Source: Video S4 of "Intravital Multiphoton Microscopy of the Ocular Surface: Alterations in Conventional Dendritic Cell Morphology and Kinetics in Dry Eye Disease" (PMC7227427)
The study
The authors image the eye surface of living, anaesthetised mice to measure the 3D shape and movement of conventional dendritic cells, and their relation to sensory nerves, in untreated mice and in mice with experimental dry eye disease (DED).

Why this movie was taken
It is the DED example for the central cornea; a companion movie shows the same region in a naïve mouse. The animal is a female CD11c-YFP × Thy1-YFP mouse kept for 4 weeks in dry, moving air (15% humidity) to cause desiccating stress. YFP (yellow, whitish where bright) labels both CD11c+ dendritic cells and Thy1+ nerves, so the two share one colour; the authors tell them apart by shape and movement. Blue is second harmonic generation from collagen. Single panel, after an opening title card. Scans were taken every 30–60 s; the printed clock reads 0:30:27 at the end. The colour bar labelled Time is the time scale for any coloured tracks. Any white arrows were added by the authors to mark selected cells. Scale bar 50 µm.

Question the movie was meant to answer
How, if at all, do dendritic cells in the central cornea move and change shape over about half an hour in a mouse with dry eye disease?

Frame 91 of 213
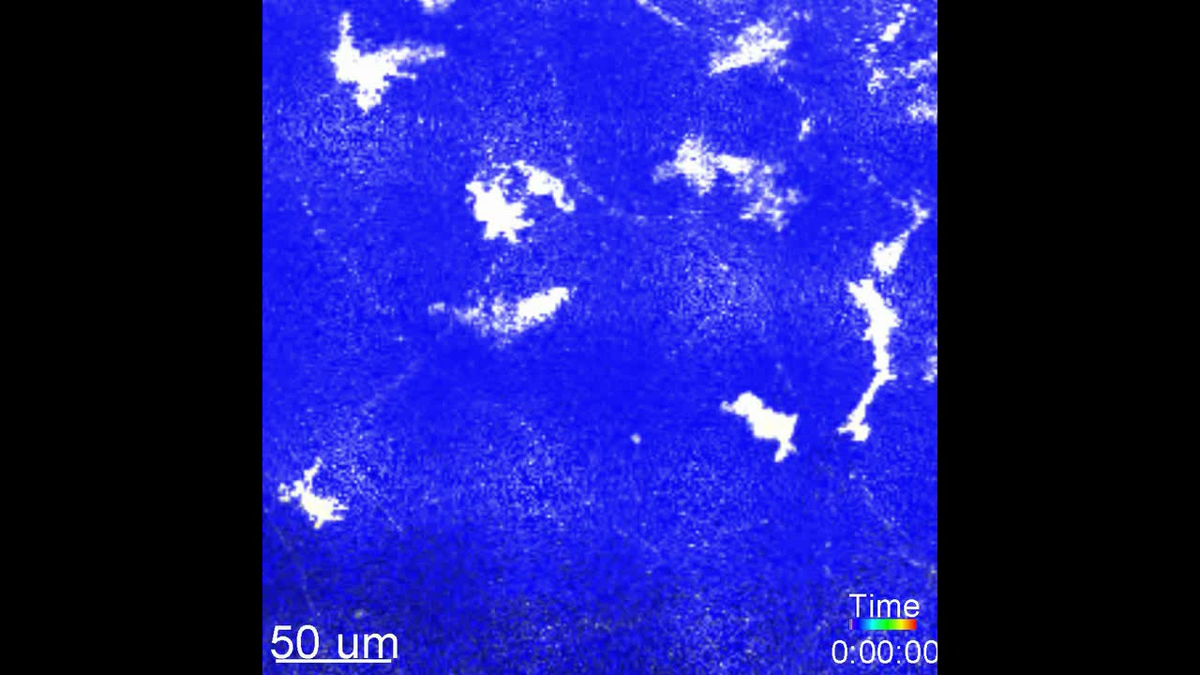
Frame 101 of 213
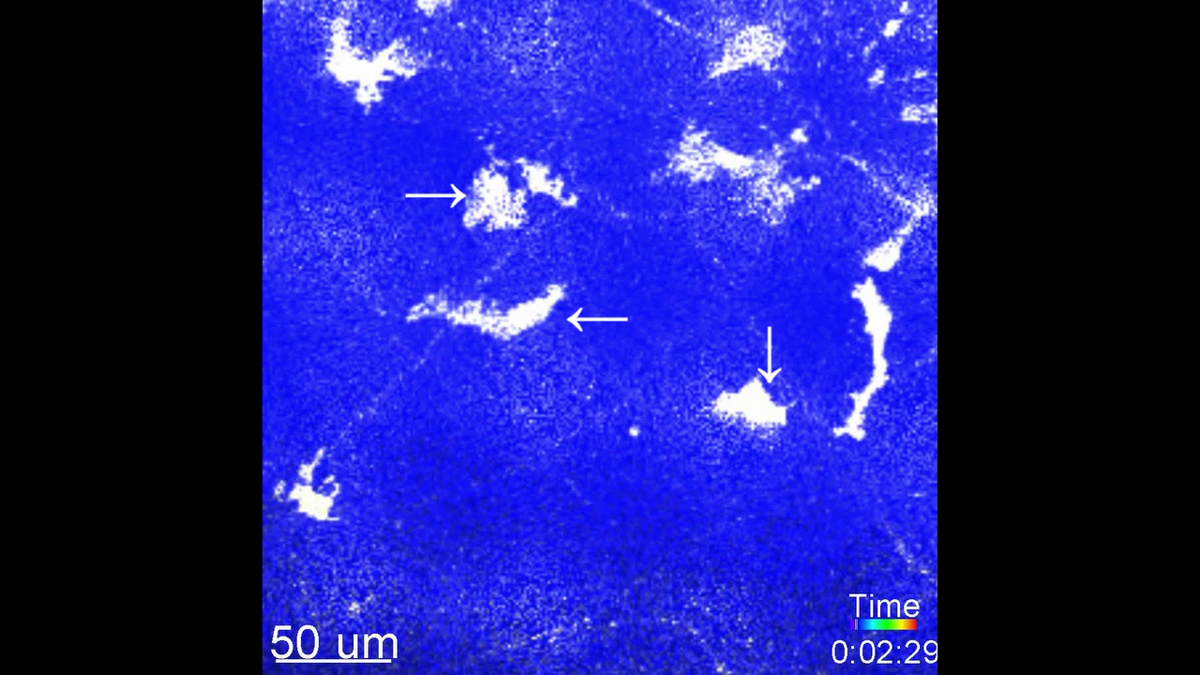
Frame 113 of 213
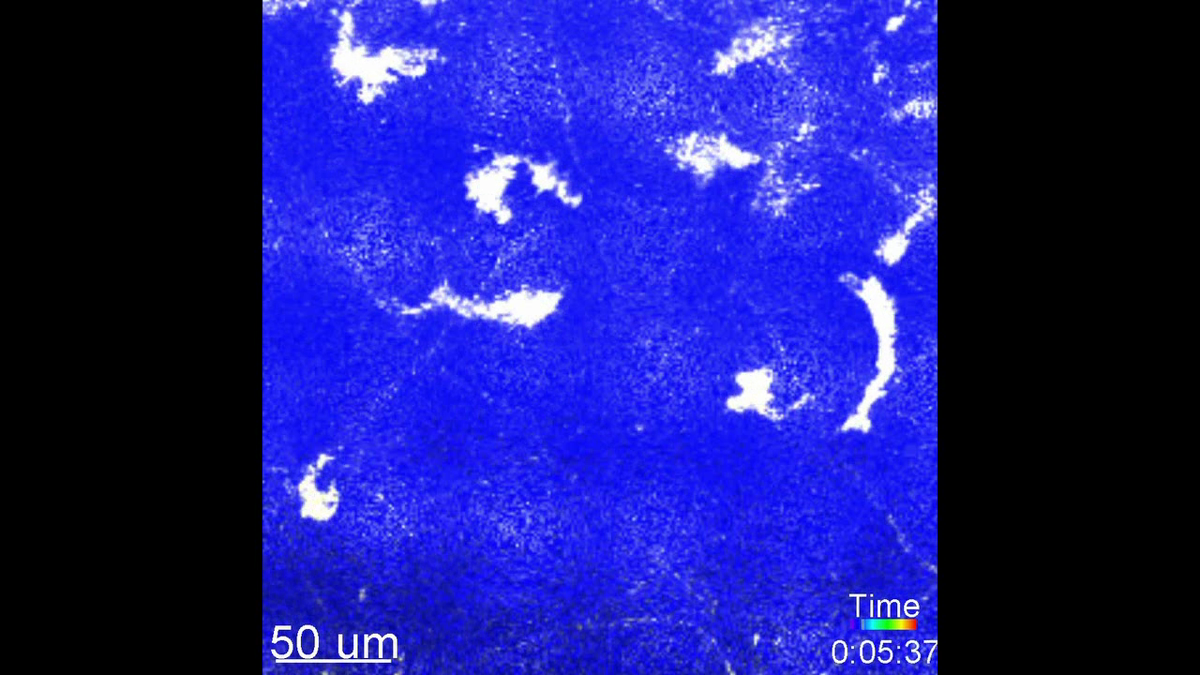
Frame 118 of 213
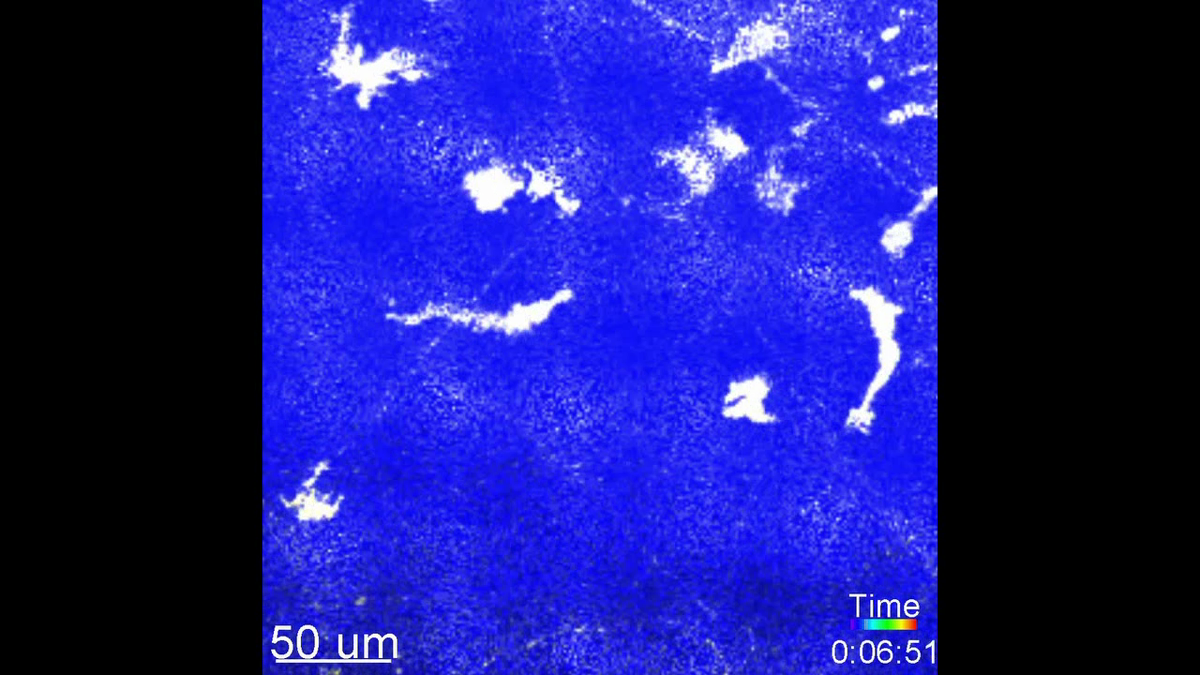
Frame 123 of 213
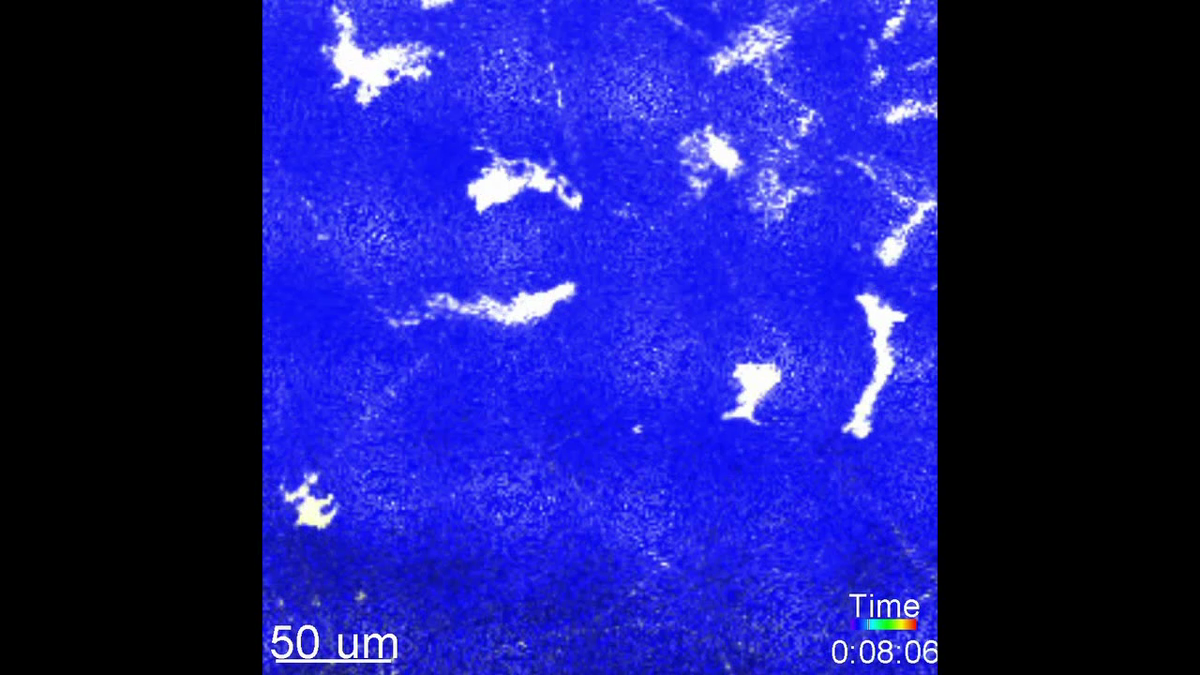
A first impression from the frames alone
Three dendritic cells appear strung along one probable axon. The notes treat the faint beaded segments one at a time. Across the sheets they fall on nearly one diagonal line. One stretch starts at the lower-left cell's finger (frames 101, 103, 153). One crosses the elongated cell (frames 101, 206, 213). One continues upward toward the third cell's foot (frames 146, 201). If this is a single fibre, three of the clearest cells lie on it, including a sessile cell, a ring-forming cell and a crawler that crosses it. That would suggest the nerve acts as a positioning landmark, even though the crawler does not use it as a track. The collinearity is seen in several frames. That it is one continuous axon, and that it attracts the cells, is inference, and a chance line through three cells is possible.

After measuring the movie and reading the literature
One nerve passes three immune cells, chance suffices
In one dry-eye mouse cornea a thin nerve fibre runs under two dendritic cells and up to the finger of a third, but it is one strand of a dense net, and the ten cells in view sit no closer to that net than randomly placed cells would.

What could not be tested comes first. The clip is a single view in one shared colour, so whether fibre and cells lie at one depth, and whether the fibre is an axon, are inference. There is one field, one animal and ten cells, and no companion movie allows the same test.

The cornea's surface carries a fine net of sensory nerves, and dendritic cells live in or near it. The first reader saw faint beads on a diagonal past three cells and asked whether one axon positions them.

The diagonal is real for two of the three cells. When about 50 distinct scans are averaged with bright cell pixels left out, a thin fibre appears beneath the elongated cell and up to the foot and ring of the right-arrow cell. It is there in all six time blocks while the cells change shape, and its pieces meet under the elongated cell to within 2-3 µm. The third, lower-left cell is joined mainly by its finger, which withdraws and leaves a gap of 15-19 µm from the traced end.

The average also shows that the fibre is one strand among many, about 1.3 mm of nerve in this field. Placing ten cells at random puts three on some fibre about half the time. Bridging fibres beneath cells, 7-8 of ten cells touch nerve against 6.3-7.0 expected, and they are not closer than random. This test would see attraction of seven in ten cells 85% of the time but of three only 31%. So general attraction is unlikely here, while a weak or partial effect remains open.

One measurement points the other way. In arrow-free scans the four cells that moved most all end nearer nerve at two of three thresholds (P about 0.005); over all ten cells it is 5-7 (P 0.02-0.03). Only the right-arrow cell and the crawler are robust; the elongated cell depends on threshold and the lower-left one on an inferred fibre. Found after looking, this is a lead only.

The paper already scores nerve contact, finds less of it in dry eye and slower movement of touching cells. Figures 4B and S4A picture cells strung on what looks like one fibre in naive cornea; Figure 2A adds nothing specific. An earlier mouse study, opened in part, says contact is expected from nerve density. The result is a true fibre in an ordinary arrangement.

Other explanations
1. Nerve as landmark or attractant (about 18%). For: in arrow-free scans 4 of 4 cells displaced over 7 µm end nearer the net at two thresholds and 4 of 5 at a third (P 0.004-0.006, rotated displacements); over all ten cells 5-7 of 10 (P 0.02-0.03). The source paper finds nerve-touching cells slower. Against: static distance not shorter than random; post hoc, one animal; the elongated cell's gain depends on threshold (7.0 to 6.4 µm at low, 15.5 to 0.4 at high); the lower-left cell's gain (about 4 to 2 µm) relies on a fibre bridged by inference; mid2 moved away at one threshold. Only ring and crawler are robust: 2 of 10 cells.
2. Separate fibres at different depths aligned by projection (about 10% for the elongated-to-ring part). For: no z data, flicker r=0.38. Against: smooth continuation; each piece visible in 42 and 41 of 50 scans.
3. Cell process or trail (about 3%). Against: stays put while cells move, joins a net.
4. Drift or averaging artefact (under 2%). Against: small drift, every time block.

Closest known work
Nearest: PMC7227427 (source, opened in part). Same mouse line; cells scored for nerve contact, and Fig 4B/S4A picture cells strung on one fibre in naive cornea. Differs: this line in S4 is not described, and no random-placement test was found in passages read.
PMC5090364 (opened, passages). Dendritic cells touch several nerve endings or sit at branch points in unwounded mouse cornea; the authors say contact is expected because any cell in the dense subbasal layer lies near nerves. Same association and same density argument; fixed tissue, no dry eye, no movement.
PMC8951464 (opened, review passages) and PMC9006562 (opened, keyword only): nothing closer found.
PMC2718741 (not opened, search summary): cell aggregates with subepithelial nerves in human keratitis.
Left as new: only the count for this one field and the untested motion lead.

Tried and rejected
First contact test gave fewer contacts than chance (3-4 against about 5.8); rejected as biased, since fibres cannot be traced under bright still cells. The bridged version is generous to contact and shows no excess.
The crawler's fibre was first pulled onto the white arrow and was redrawn before; checks still use the older trace. A false stretch along the frame edge was removed.
The three-cell motion test (P 0.003) chose its cells after looking and included arrow-marked scans; replaced by the all-cell, arrow-free test, which gives P 0.02-0.03.
Needed but not possible: z-stack tracing, separate nerve and cell reporters, many fields, the same test in a naive movie with enough cells.

